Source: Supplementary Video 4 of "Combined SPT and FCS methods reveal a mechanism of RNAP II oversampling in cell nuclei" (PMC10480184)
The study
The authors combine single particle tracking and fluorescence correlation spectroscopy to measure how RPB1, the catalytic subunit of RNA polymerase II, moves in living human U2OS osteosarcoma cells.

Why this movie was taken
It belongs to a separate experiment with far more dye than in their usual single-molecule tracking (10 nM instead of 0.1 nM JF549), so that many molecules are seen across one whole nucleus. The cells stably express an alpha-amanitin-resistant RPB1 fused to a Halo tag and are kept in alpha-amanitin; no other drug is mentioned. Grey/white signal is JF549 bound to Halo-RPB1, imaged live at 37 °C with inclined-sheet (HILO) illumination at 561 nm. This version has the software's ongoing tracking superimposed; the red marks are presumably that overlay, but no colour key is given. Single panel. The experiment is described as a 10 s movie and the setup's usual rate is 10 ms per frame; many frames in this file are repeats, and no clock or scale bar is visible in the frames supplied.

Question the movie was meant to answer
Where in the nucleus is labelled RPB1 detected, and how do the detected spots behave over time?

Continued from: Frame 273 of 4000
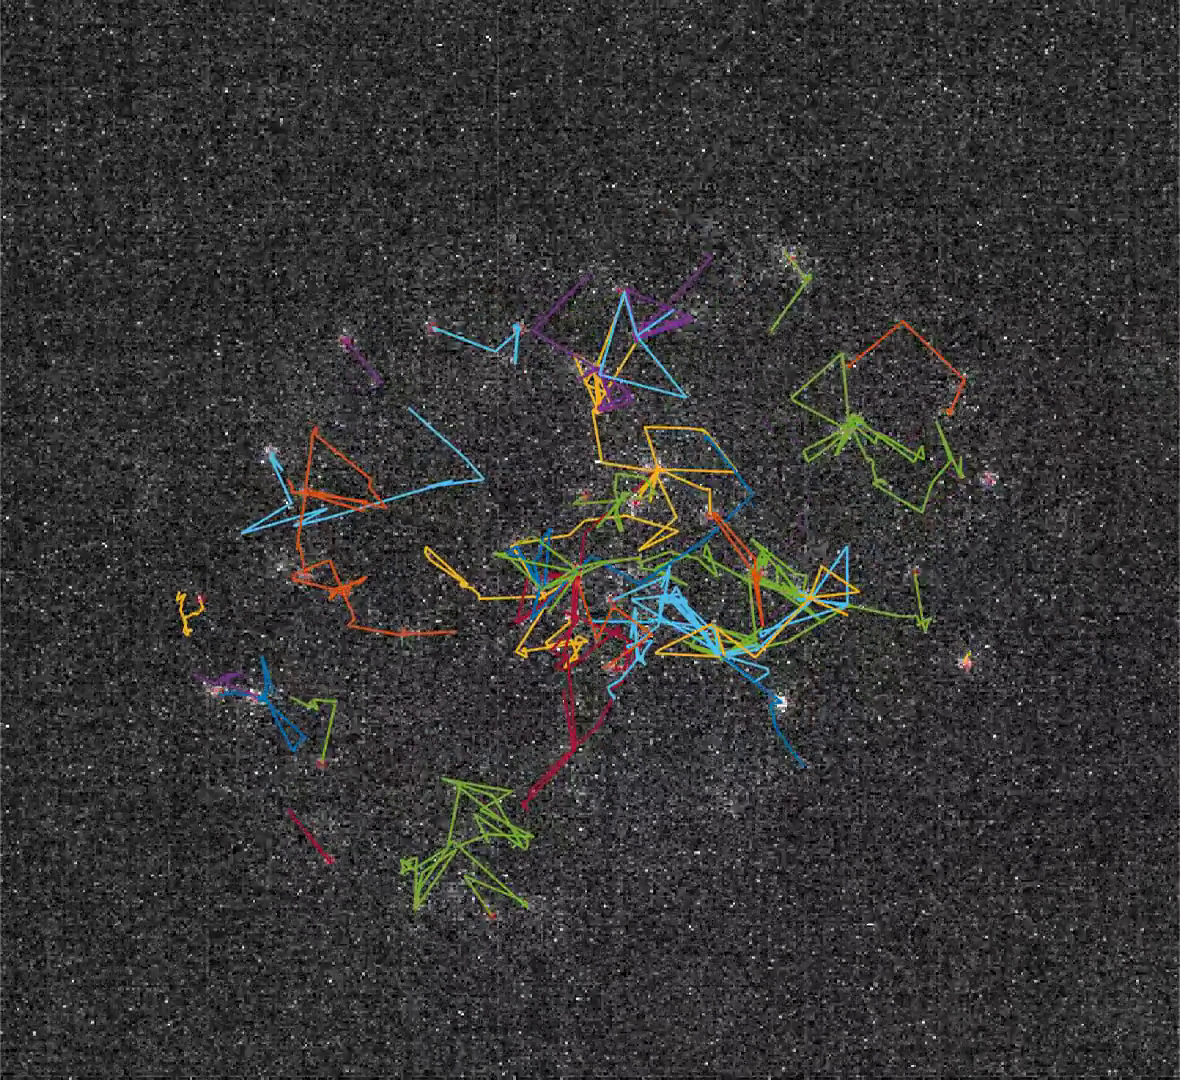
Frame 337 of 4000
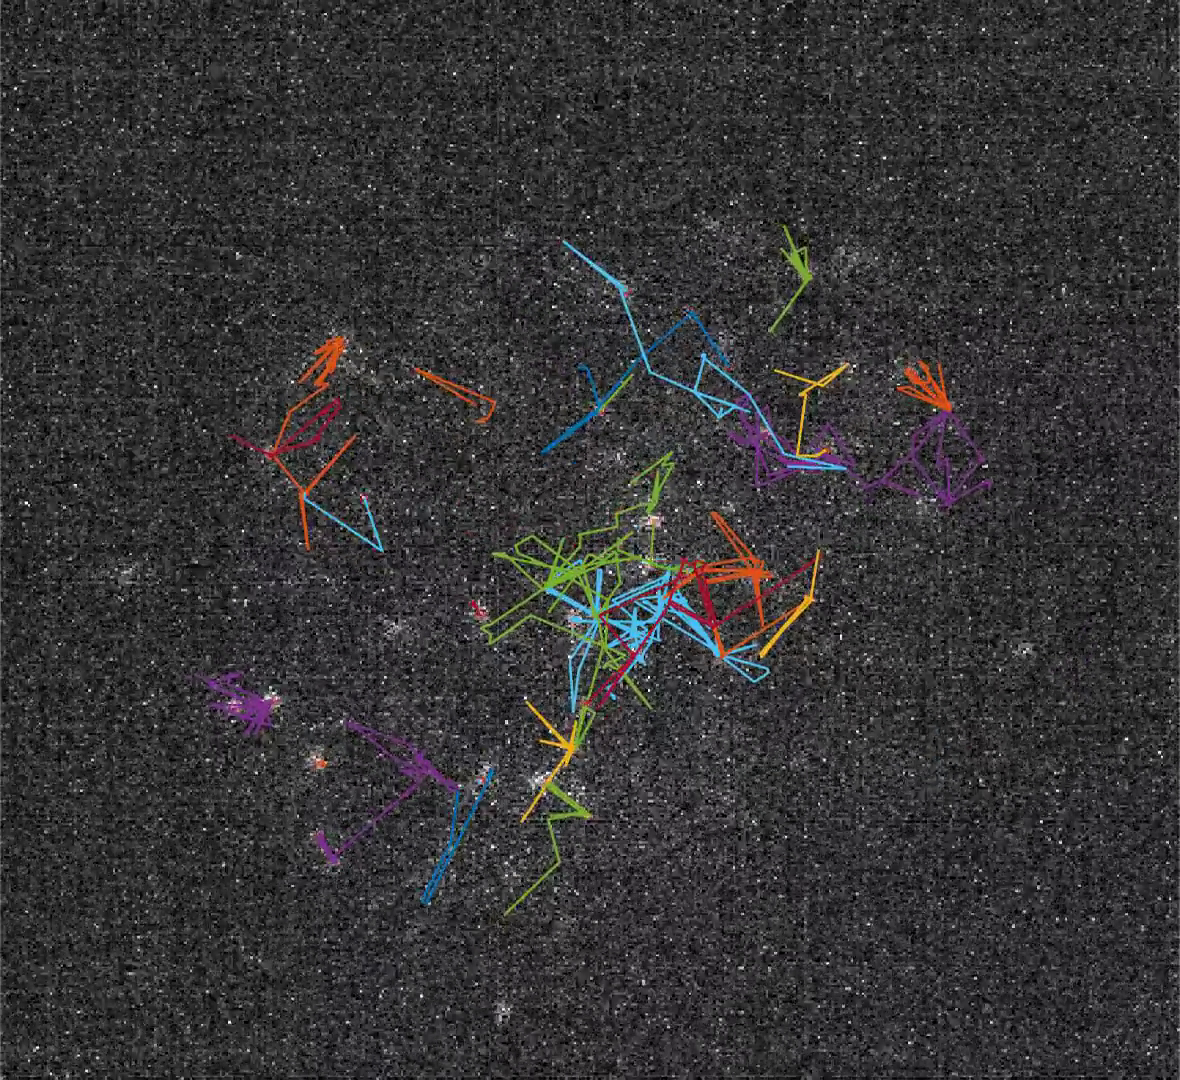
RNA polymerase II now gives its clearest confined signal at the lower left flank. RPB1 recurs there through this roughly 0.16 s interval, brightening midway, while its path becomes a tight tangle. This refines the earlier turnover reading: at least one molecule is probably held on chromatin that jiggles locally, although replacement by neighbours could add to the spread. The upper left flank also keeps a recurring site, fainter by the end.

By contrast, RPB1 on the right flank gathers again, with several spots appearing and shifting before the group fades to haze. The flank may favour repeated visits, but chance arrivals remain possible. The bright lower-right spot is lost almost at once, too abruptly to separate release from focus loss or dye blinking or bleaching.

In the lower nucleus, compact RPB1 spots return after tracks had ended, confirming that the track-poor region was not permanently empty of polymerase. The centre still flickers at slightly different sites, giving no new support for a lasting cluster.

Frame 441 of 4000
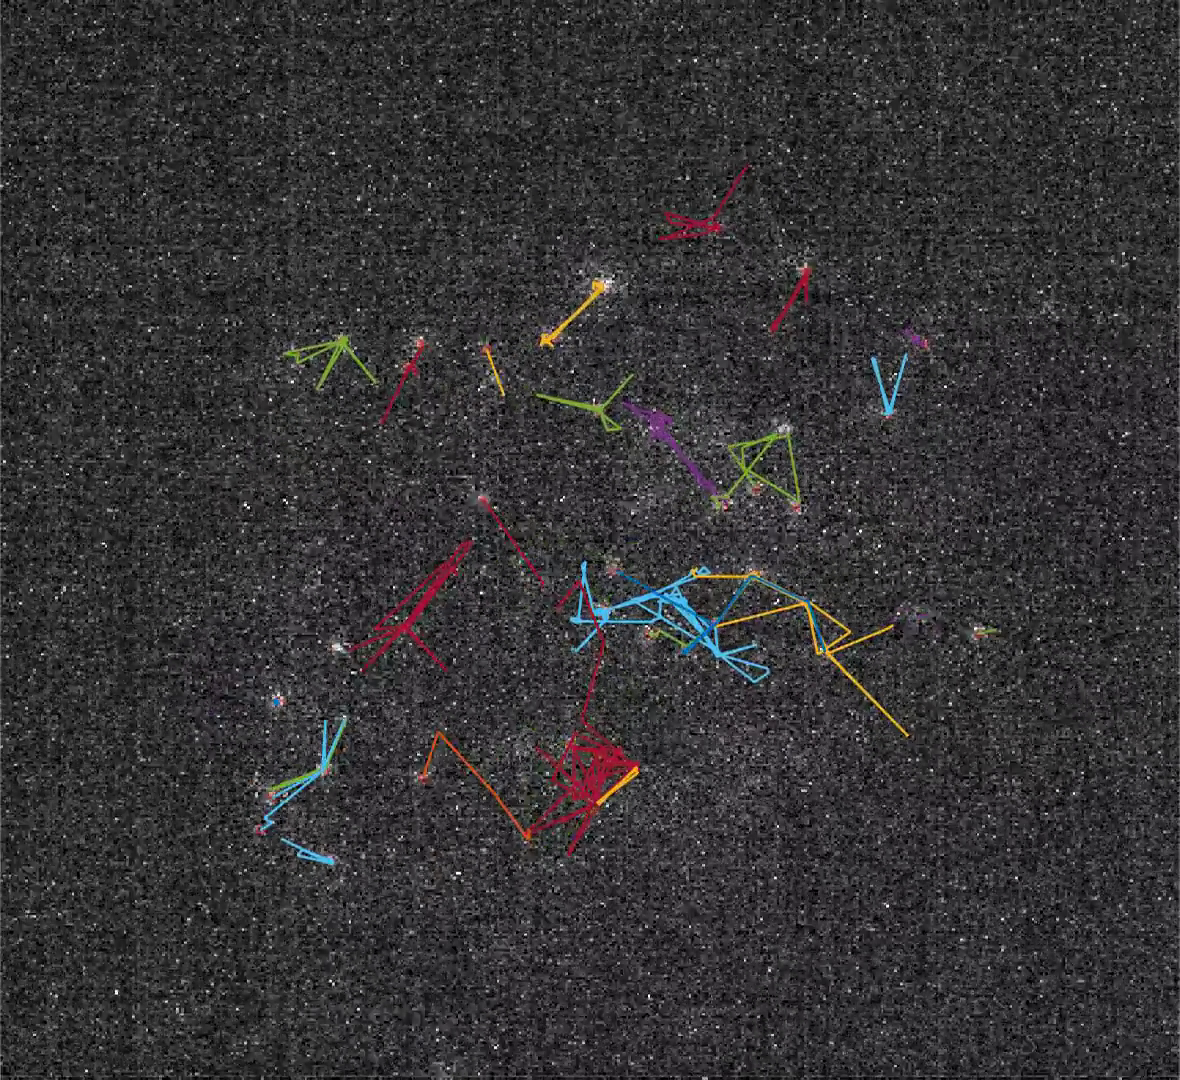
RNA polymerase II keeps its lower left flank site occupied while its groupings elsewhere form and break up. RPB1 recurs there over this roughly 0.26 s interval (if the file spans 10 s), and a compact spot remains near the same site after the long tangled path ends. The end of that path is therefore not evidence of release: a blink may have broken the track, or another polymerase may have replaced the first. With the previous interval, occupancy reaches about 0.4 s, compatible with a promoter attempt or the start of a longer engagement. The upper left flank site also recurs, but under successive tracks.

RPB1 just above the centre brightens early and disperses; later a hazy patch there gives way to several compact spots nearby, more like turnover than a lasting cluster. In the lower centre, RPB1 brightens and a dense tangle develops, perhaps local binding mixed with mislinked neighbours. Long straight links left of centre do not show polymerase crossing the presumed nucleolus.

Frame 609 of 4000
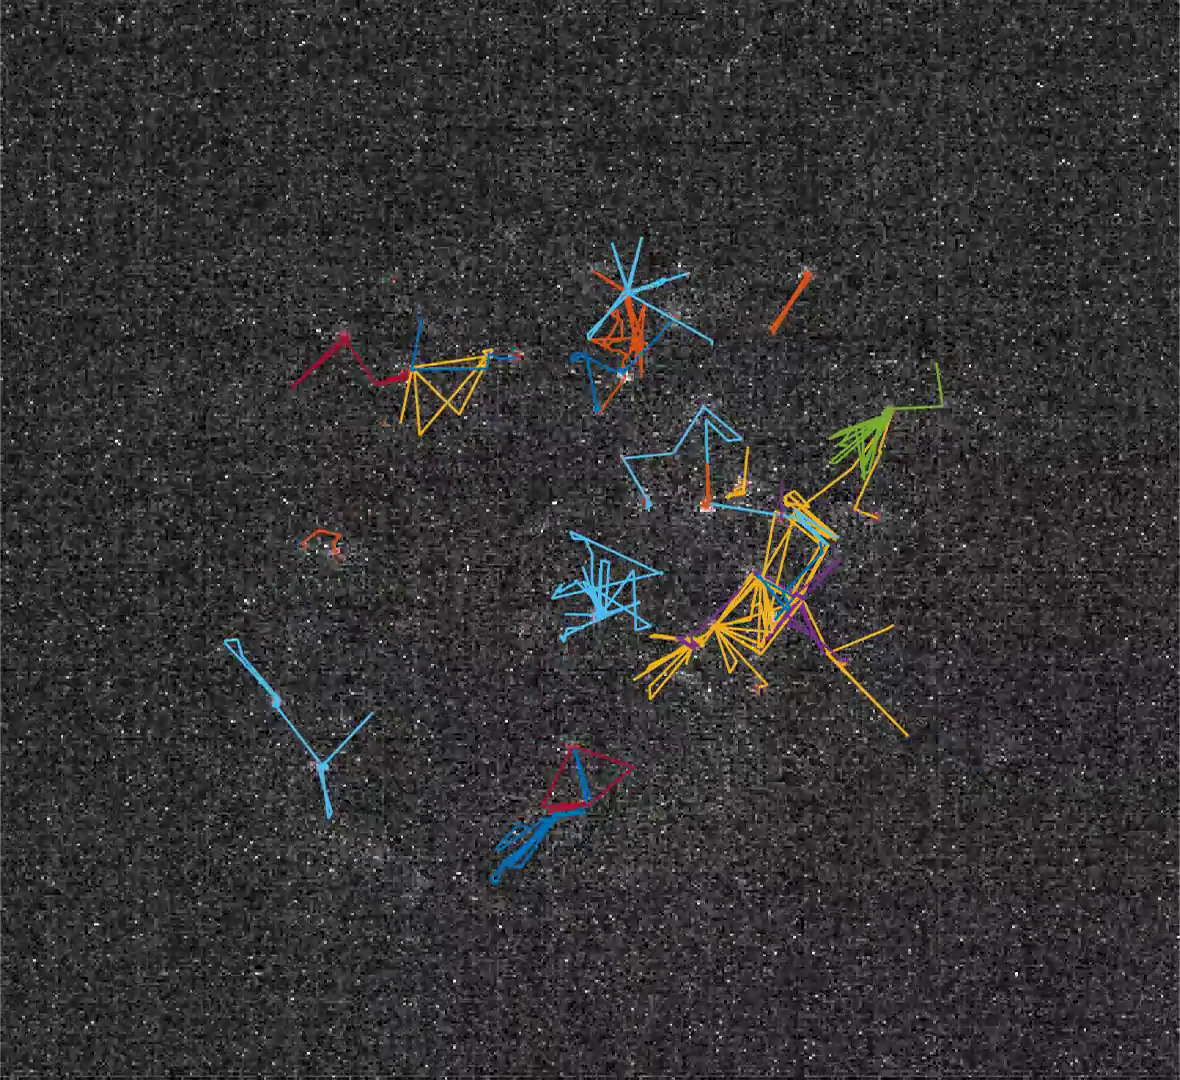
RNA polymerase II shows its steadiest behaviour so far at the edges of the nucleus, while denser groups inside still turn over. RPB1 on the lower left flank recurs through this roughly 0.4 s interval (if the file spans 10 s) at two separate sites, about five spot widths apart. The older one lapses for a few hundredths of a second midway and then returns, taking its apparent occupancy to about 0.8 s; the newer one, lit by the end of the previous interval, persists throughout. Two held polymerases explain this better than one moving molecule, because both spots are often visible together. Sites at the upper left and upper right flanks also recur under successive tracks. Chromatin holding is the likeliest cause, although replacement is possible, and even this duration cannot distinguish initiation from elongation.

Just above the centre, RPB1 brightens into a crowded patch and disperses within about 0.1–0.2 s, yet a compact spot keeps recurring at its lower edge. One held molecule amid passing neighbours would explain both.

To the right of centre, the growing tangle repeatedly returns to a few fixed points, so it probably joins several held polymerases rather than tracing one traveller. RPB1 recurs beside the dim area left of centre but hardly ever inside it, so the nucleolus reading stands.

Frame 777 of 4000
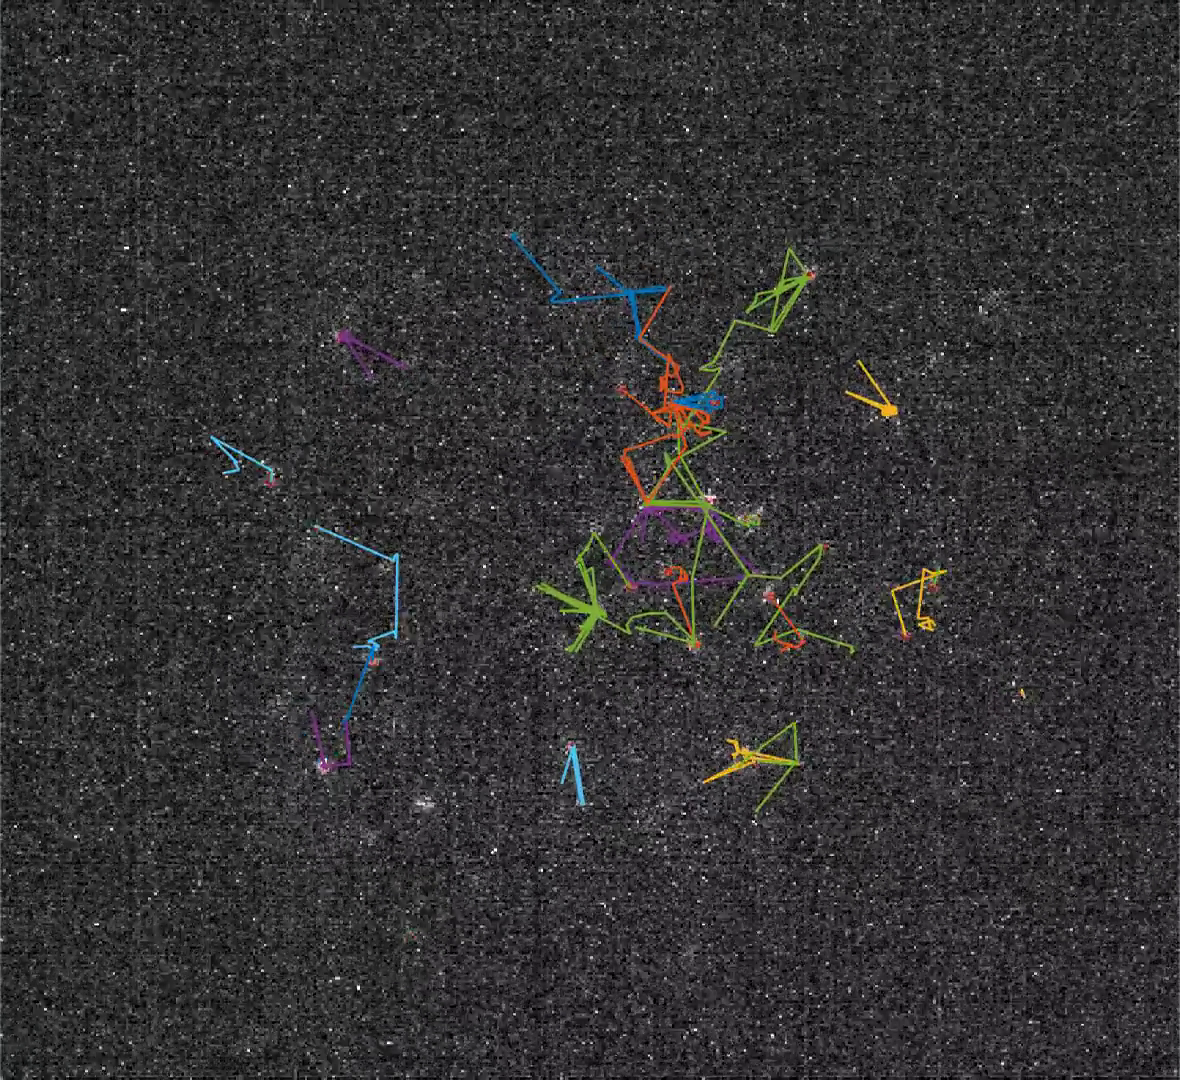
RNA polymerase II now shows a persistent site at the nuclear centre, where RPB1 signal recurs through this roughly 0.4 s interval (if the file spans 10 s). Successive tracks hop between it and a neighbouring fixed point, more simply read as two held molecules than one shuttling. Earlier notes stressed the centre's flicker; lasting single-site binding there now looks likelier, but not a lasting cluster.

At the right flank, RPB1 fades and loses its track, leaving faint signal, then returns as a compact spot at the same site for the last 0.2 s or so. A blinking dye, a defocused molecule or a replacement polymerase could explain this.

The two lower left sites and the upper left and upper right flank sites also recur. Apparent occupancy reaches about 1.2 s at the older lower left site and about 0.9 s at the newer one, still too short to identify elongation.

Just above the centre, the crowded patch loosens before a bright RPB1 spot appears lower down with a short-stepped path, probably local motion, although neighbours may contribute. The large tangle right of centre ends abruptly, which need not mean that polymerases left together.

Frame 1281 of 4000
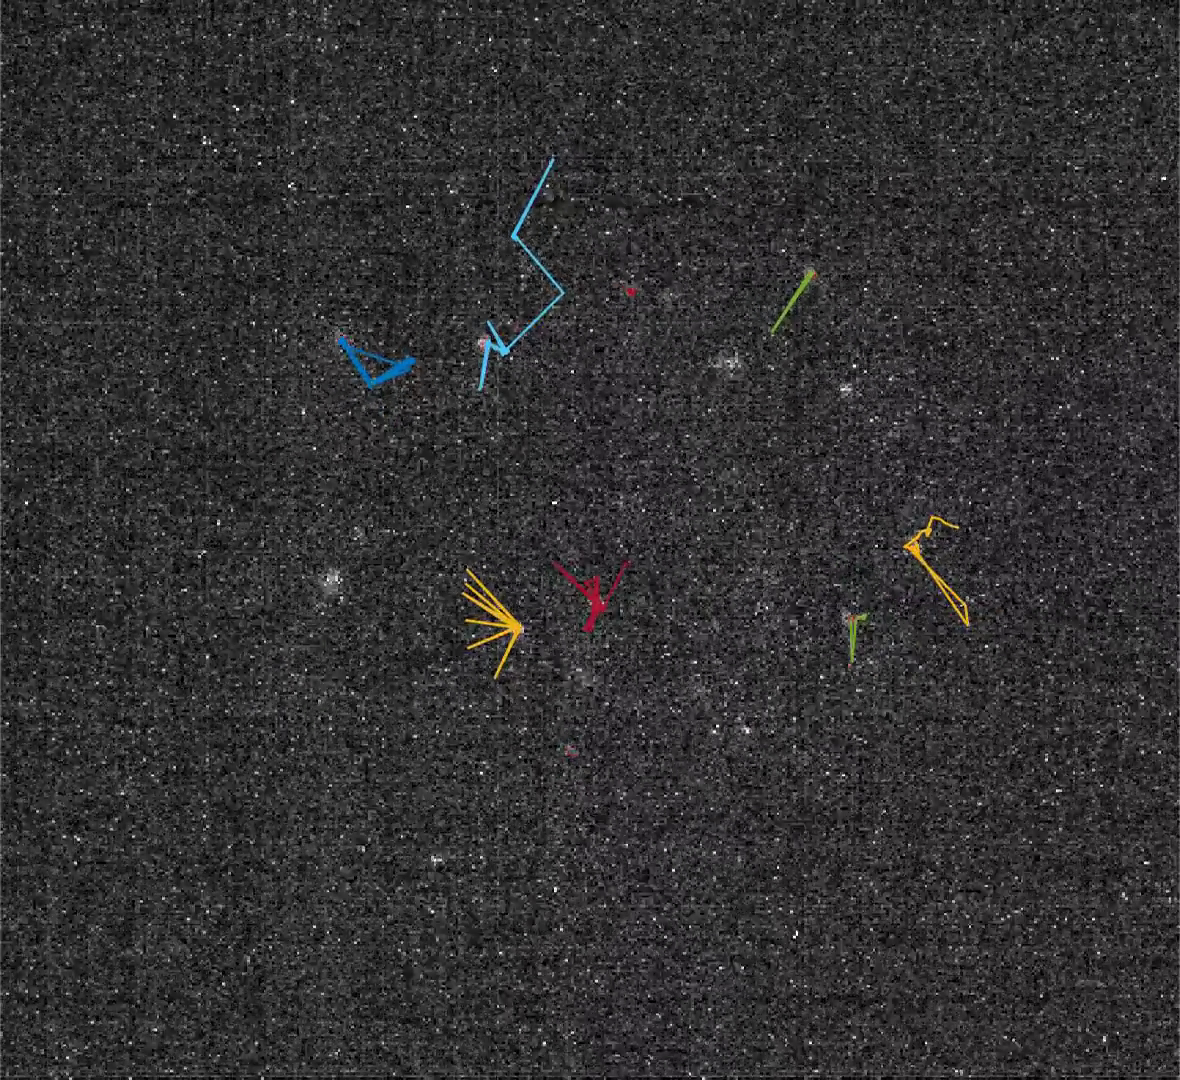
Fewer RNA polymerase II molecules are detected as this roughly 1.3 s interval proceeds (if the file spans 10 s), while a handful stay put. The decline across the nucleus is more likely progressive JF549 bleaching than polymerases releasing together; unbinding or focus loss could add to it. Bright untracked spots still appear at the left flank and above the centre, so part of the pool remains visible.

RPB1 recurs at the upper left and upper right flanks throughout, and just below the centre under a lasting track. The two upper flank sites have given signal, with flickers, at nearly unchanged positions since the movie's first frames, about 3.2 s ago on the same scale. That strongly suggests chromatin holding and outlasts many failed promoter attempts measured elsewhere, but does not demonstrate elongation. Of the two lower left sites, the older is lost early, after about 1.2 s of apparent occupancy, and the newer fades later, after about 1.4 s or slightly more. The bright right-flank site also goes; bleaching would look like release.

As crowding falls, the central web ends and leaves short fans on fixed sites, supporting the view that earlier tangles joined separate molecules.

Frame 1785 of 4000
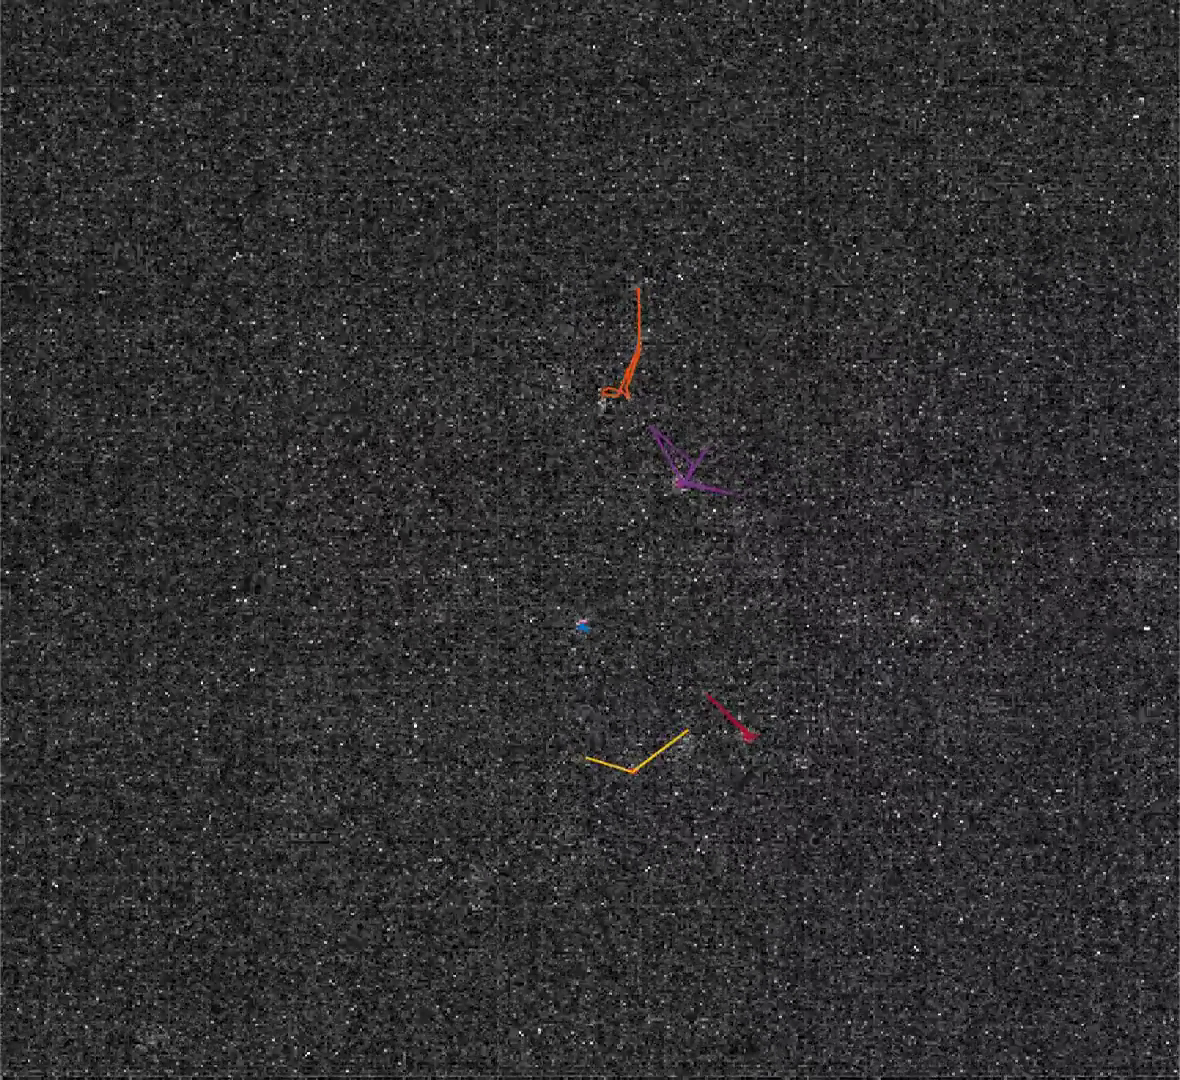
RNA polymerase II is now visible mainly as a few held molecules, as detected RPB1 thins further over this roughly 1.3 s interval (if the file spans 10 s). Progressive JF549 bleaching remains the likeliest cause, although release or focus loss could contribute. The two upper flank sites, occupied since the movie began, are lost here: upper left after about 3.8 s and upper right about 0.2 s later. Both were being watched from the first frame and may have bleached, so neither figure is a true residence time.

RPB1 in the lower right dims sharply and then regains a marker, though only faint signal, at essentially the same place. A blinking or defocused molecule that never left would explain this, as would rebinding by another polymerase. Just below centre, by contrast, the track lapses but weak RPB1 signal continues at the site, so polymerase there probably stayed and merely fell below detection.

Above centre, a bright RPB1 appears abruptly and holds one position for about 0.7 s. After it is lost, bright signal appears several spot widths lower, more likely a neighbour than local movement. With so few molecules visible, empty areas no longer help identify nucleoli.

